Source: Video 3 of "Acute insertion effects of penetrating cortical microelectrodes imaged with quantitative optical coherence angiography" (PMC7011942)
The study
The authors push silicon microelectrodes in discrete steps, at a shallow angle, into the motor cortex of isoflurane-anaesthetised wild-type (C57BL/6J) mice beneath a glass window, and image the tissue and its blood vessels with label-free optical coherence tomography (OCT).

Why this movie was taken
It follows one animal (W82, 2-shank electrode) through seven frames, which should be baseline, four insertion steps and two extraction steps (order taken from the matching figure). Columns, left to right: OCT reflectance (grey), angiogram (bright = moving blood cells; static blood gives no signal) and colour flow map (velocity estimate, 0 to 0.8 mm/s; large vessels are largely outside the linear range). Rows, top to bottom: depth slices 0-100, 100-300 and 300-500 µm below the window. The large horizontal vessel is a branch of the anterior cerebral artery. Each panel is a strip scan of about 1 × 2 mm. Imaging took about 30 min per insertion step; no clock or scale bar is printed.

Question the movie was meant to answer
Do the vessels, the perfused capillaries or the blood flow change as the electrode is inserted and withdrawn, and if so where and at which depths?

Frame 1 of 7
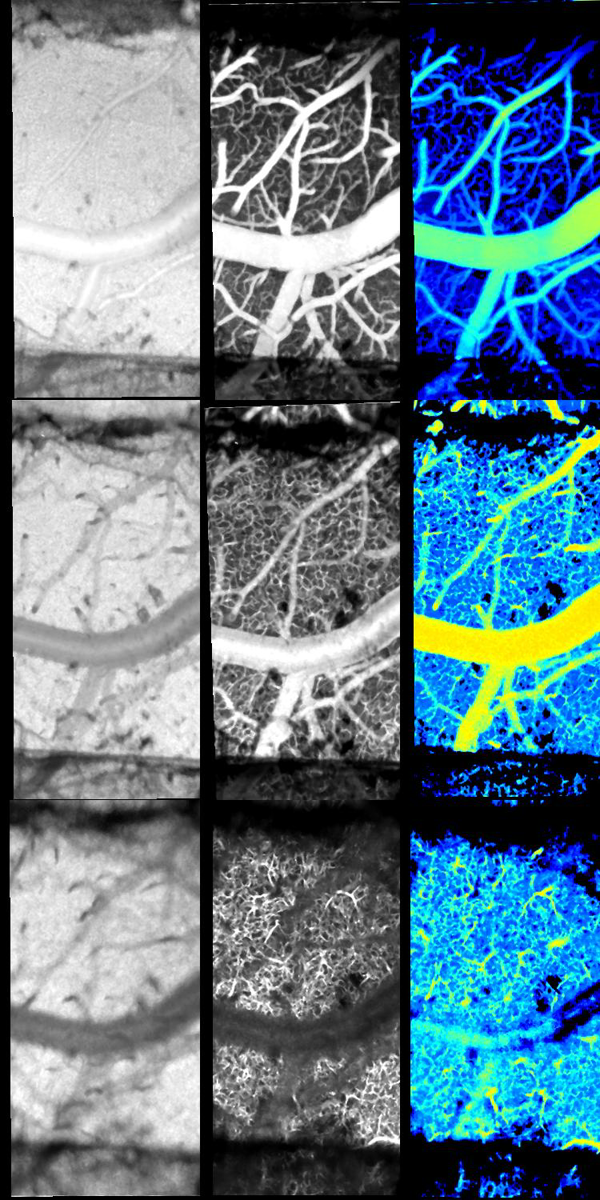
The mouse motor cortex is fed from its surface: pial arteries spread over the brain, penetrating arterioles dive into the grey matter, a dense capillary mesh exchanges oxygen and glucose with neurons and glia, and venules carry the blood back up. Neurons store little fuel, so they depend on continuous flow. A silicon shank could tear or compress these vessels, or stretch them by dragging tissue, and the experiment asks which of these happens and how deep it reaches.

No shank is visible yet, and the bed is well perfused, as expected at baseline. Moving blood cells fill the anterior cerebral artery branch and the surface tree in the top slice, where flow is fastest in the wide trunk. From 100 to 500 µm a nearly continuous capillary mesh carries slower flow, with a few faster segments that are probably penetrating arterioles or ascending venules. The dark band beneath the large artery in the deepest slice is mostly its optical shadow, so capillaries there cannot be judged. Small signal-free patches already lie beside this artery in both deeper slices; they may be shadowed or poorly perfused tissue, but since they precede any visible shank, they should not later be counted as insertion damage.

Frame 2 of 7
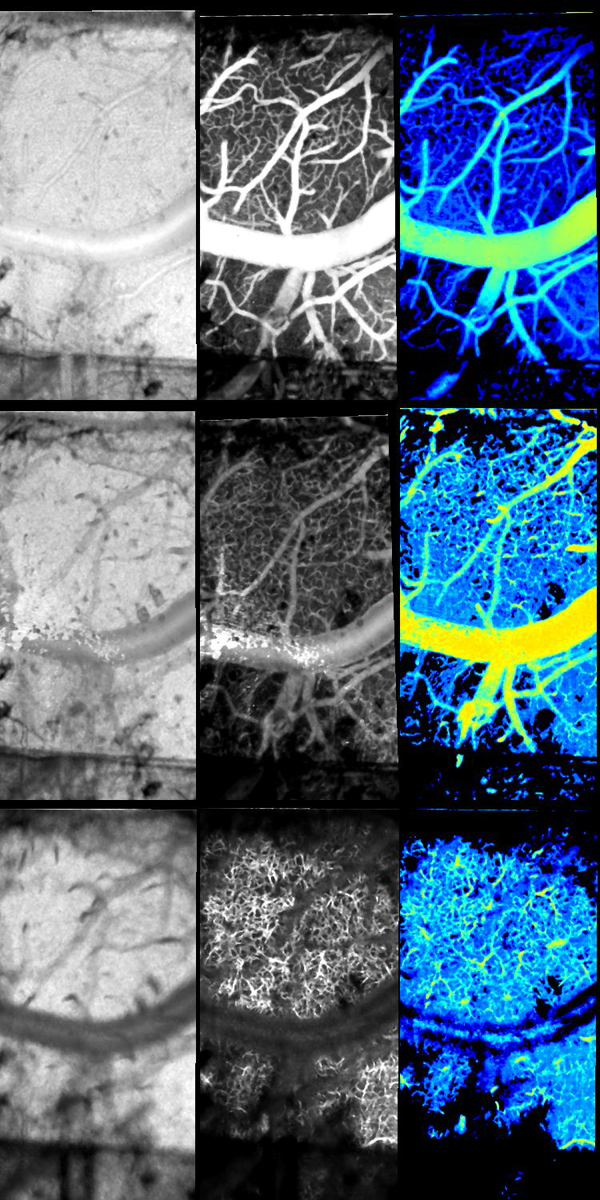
Flow signal from the capillaries is now lost between the large artery and the edge where two parallel strips, the entering shanks, have appeared, but part of this loss is optical. The 300-500 µm mesh there breaks into islands: beside the shank path, flow-map coverage falls from nearly all of the tissue to under half. Reflectance in the same tissue drops by about 30%, so shadowing by surface blood, debris or the device explains some of it. The thick branch on this side shows a surface gap exactly where a dark patch now lies over it, so the gap may be a shadow and is weak evidence for stopped flow.

The shanks probably also compress or stretch nearby capillaries, whose thin walls and low pressure let them stall before larger vessels do; some may be torn. Away from the path on the same side, and across the artery, the deep bed keeps its pattern and nearly all its coverage.

One far-side surface branch is already slightly narrower, by about 15%, which could be an early rise in vascular tone. The speckle over the artery is also in reflectance and is probably an artefact. The angiogram dimming at 100-300 µm is likely display rescaling, since the far-side flow map barely falls.

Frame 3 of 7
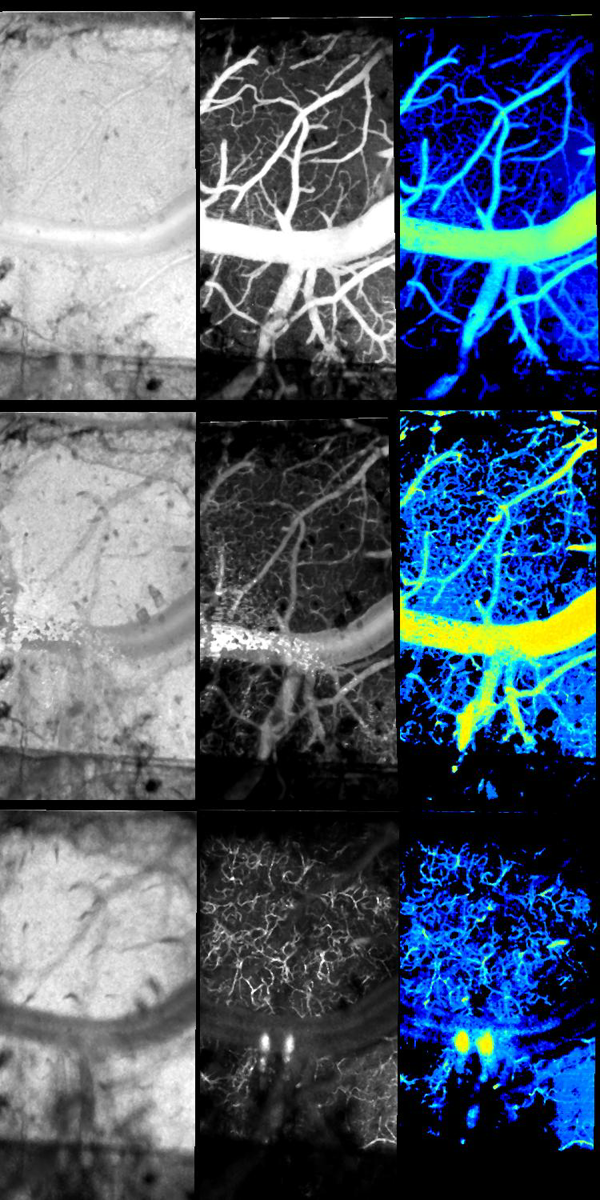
Capillary perfusion is now failing well beyond the insertion side, while the main artery keeps flowing. Across the artery the 300-500 µm mesh thins to separate winding segments, with flow-map coverage falling from nearly complete to a little over half, and the 100-300 µm bed thins too. Reflectance there barely changes and the flow map falls with the angiogram, which argues against shadowing or display rescaling.

The loss is not centred on the shanks. It is deepest in the parts of the far-side cortex farthest from the artery and off to one side of the path, so squeezing by pushed tissue alone explains it poorly. A fall in supply fits better: a long far-side surface branch has narrowed by about a quarter since baseline, while a neighbouring limb that joins the large artery keeps its width. The dense patch to the side on the insertion side also thins to a few segments, so the loss is wide and falling blood pressure or an anaesthetic change cannot be excluded.

Two bright spots at 300-500 µm, at the near edge of the artery, are probably strong shank reflections, so their apparent fast flow is not blood. The gap in the thick branch partly refills, but the dark patch over it has also lightened, so recovery of flow there is not shown.

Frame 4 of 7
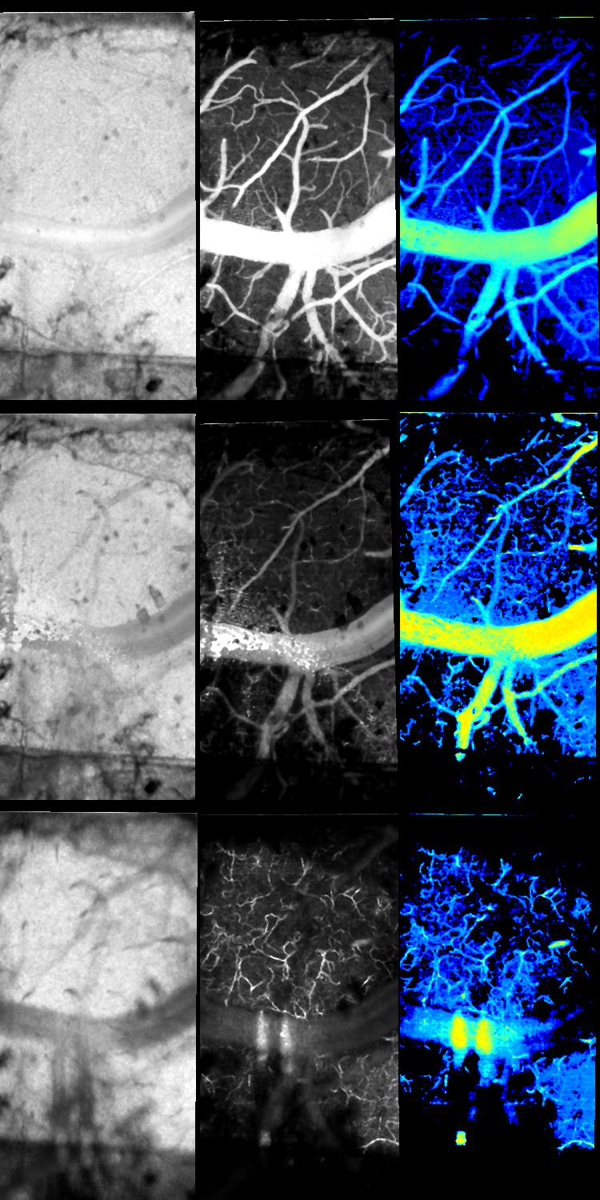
A far-side surface branch has constricted to about half its baseline width, and the capillary bed across the artery is at its sparsest so far. The branch and its side limb narrow together without dimming, whereas the limb beside them that joins the large artery, and the artery itself, keep nearly the same width. Such selectivity points to a real change in those vessels rather than display scaling. Estimated flow in the far-side branches also falls, in the surface slice as well as at 100-300 µm. Reduced inflow probably starves the capillaries downstream: at 300-500 µm less than half of the far-side tissue carries flow signal, and gaps widen at 100-300 µm.

Arteriolar constriction is the likeliest cause, although the vessel type is unproven and displaced tissue could press on the branch. The dense patch off to one side on the insertion side is also reduced to a few segments over haze, so a general fall in perfusion may contribute; still, that alone would not narrow one branch and spare its neighbour.

The paired shank reflections have lengthened forward by roughly 80 µm, to lie beneath the artery. The diffuse flow signal around them lacks vessel shape and is probably motion or noise. The main artery stays open, although its flow estimate is largely outside the linear range.

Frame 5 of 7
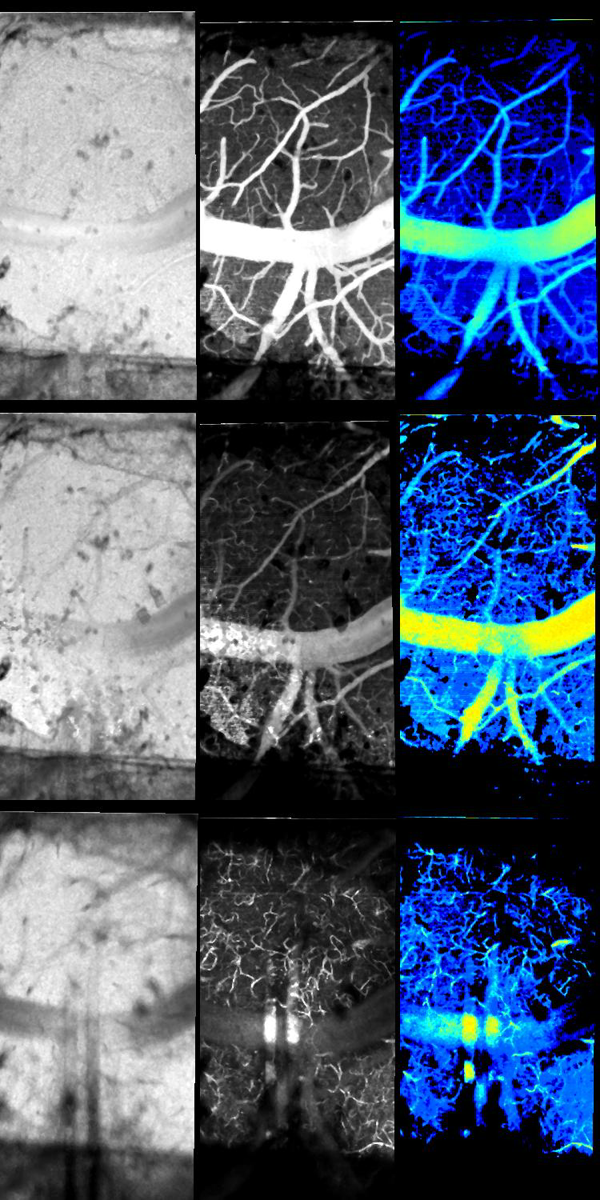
The shanks have now passed beneath the large artery into the far-side cortex, yet the far-side bed loses little more flow. Their paired shadows at 300-500 µm run past the artery, while the brightest reflections stay under it, so those do not mark the tips. Far-side capillary coverage stays near half in the deep slice and rises only slightly at 100-300 µm. The constricted far-side branch also stays at about half its baseline width, so the bed seems to sit at a low, steady perfusion set largely by its supply rather than falling further with each advance.

On the insertion side, capillary segments reappear at 300-500 µm to either side of the shanks. Reflectance brightens there at the same time, so a clearing shadow probably reveals some vessels that were never stopped; refilling may add to it. The thick branch is continuous again, as the dark patch over it has also lightened.

The blotchy sheet of apparent flow at 100-300 µm on the insertion side is not vessel-shaped and is probably motion or reflection noise rather than reperfusion or a bleed. The artery's flow estimate dips only directly above the shanks and is unchanged to either side, which suggests interference from the device more than slowed blood. No rupture is visible.

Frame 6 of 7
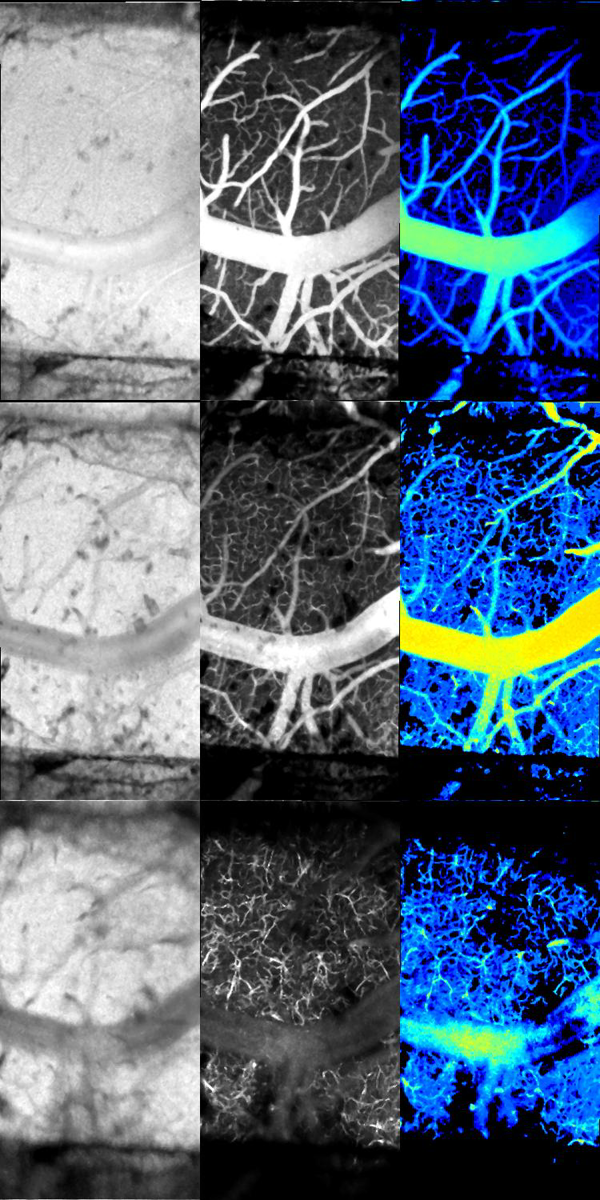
The shanks have been pulled back, and far-side capillary flow begins a modest return. Their shadows have cleared from the far-side cortex and the bright reflections under the artery are gone, but a fainter pair of dark lines at about the same spacing remains on the insertion side at 300-500 µm. These could be shanks still partly inserted or the tracks they left.

Across the artery, deep flow-map coverage rises only from about half to three-fifths, and more clearly at 100-300 µm, where branching capillaries begin to link up. The narrowed far-side branch has widened slightly, to about 60% of its baseline width, so easing constriction may be letting red cells back into stalled capillaries. Release of squeezed tissue and lower motion noise could contribute, so torn vessels are not needed to explain the part that returned.

On the insertion side, distinct vessels replace the blotchy sheet, which supports reading it as device-related noise. Deep coverage there stays near half although reflectance is almost back to baseline, so shadow alone no longer explains the missing capillaries.

The artery's apparent flow drops at one end in the surface slice, but its signal brightens in the slice below, so the vessel has probably shifted deeper rather than slowed. It remains continuous, with no visible rupture.

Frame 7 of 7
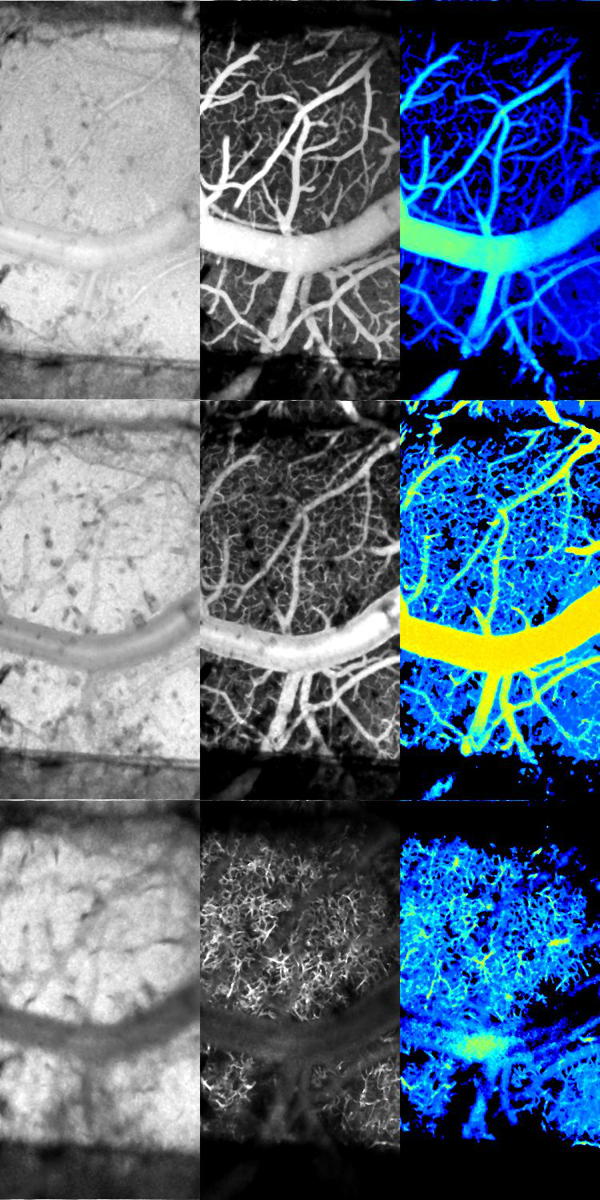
Capillary perfusion now recovers strongly in the far-side cortex but not on the insertion side. Across the artery at 300-500 µm, short interlinked segments refill most of the former gap, and coverage rises from about three-fifths to 85% of the tissue, with a similar level at 100-300 µm. Recognisable vessels stay in place as the mesh thickens around them. New vessels cannot grow this fast, so red cells have probably re-entered existing capillaries that had stalled.

The far-side surface branch has widened again, to about three-quarters of its baseline width, and its estimated flow rises in both upper slices. Returning inflow through a relaxing vessel therefore probably drives much of the refilling, which also reaches far from the shank path. Rising blood pressure, lower noise and a small depth shift of the branches between slices could add to the apparent gain.

In the deep insertion-side tissue, only about half the area beside the shank path carries flow signal, no more than in the previous frame, and faint traces of the path remain. Reflectance there is only about 10% below baseline, so lasting capillary damage or persistent stalling is likely in part, although overlying branches still shadow the centre. The large vessels remain continuous, but restored flow does not exclude leakage or damage to neurons.

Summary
Surface arteries feed a capillary mesh that continuously supplies the cortex. At baseline (frame 1) this mesh was nearly complete from 100 to 500 µm. Capillary signal fell first along the entry path (frame 2), partly because shadows darkened that tissue, then widely across the artery (frame 3). Over frames 2-4 a far-side surface branch narrowed to about half its width and far-side flow slowed, while a neighbouring limb and the main artery kept nearly their width. Deep far-side coverage fell from 98% to about 48% of the tissue (frame 4), held there in frame 5, then rose to 61% and 85% (frames 6 and 7) as the shanks were withdrawn and the branch widened to about three-quarters. The deep bed beside the insertion path stayed near half coverage. Reduced inflow, with stalling of capillaries, probably explains much of the far-side loss. No rupture was visible.

With about 30 min of imaging per insertion step, the loss probably developed over one to two hours. The movie prints no clock, and extraction times are not given, so the speed of recovery is unknown.

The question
The movie answers it partly. Perfused capillaries clearly change, most strongly at 300-500 µm but also at 100-300 µm. Far from the shanks the loss is largely reversible; beside the path it is not reversed by frame 7. Surface vessels keep their layout, but one far-side branch reversibly narrows. The insertion-side branch gap (frame 2, again in frame 4) lies under a dark surface patch and may be a shadow.

Shadowing, shank reflections, motion, depth shifts and display scaling limit the readings. One animal cannot separate insertion from anaesthetic or blood-pressure drift: in another movie of this study with no visible shank, deep coverage rose from about 48% to 81%, while a two-shank insertion in another animal left the deep mesh largely intact.

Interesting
1. A far-side branch and its side limb narrow by nearly half without dimming, then partly reopen, while the limb next to them hardly changes. Selective arteriolar constriction could starve the bed downstream. Confidence is high for narrowing, moderate for its role, low for vessel type. Test: measure diameter and red-cell speed by two-photon microscopy, with and without a vasodilator.

2. The far-side loss is deepest away from the shanks, which fits lost supply better than squeezing. Spreading depolarisation can be followed by vasoconstriction lasting over half an hour (PMC7416967), but in mice the flow response to a needle prick lasted only minutes (PMC10454766), so repeated waves might be needed. Confidence in this cause is low. Test: record DC potential, arterial pressure and anaesthetic depth during insertion.

3. The far-side mesh refills in frame 7, but the deep insertion-side mesh does not. Capillaries there may be torn, plugged by blood cells or pinched by swollen tissue. Confidence is moderate for the difference, low for mechanism. Test: image labelled plasma, leukocytes and pericytes through withdrawal.

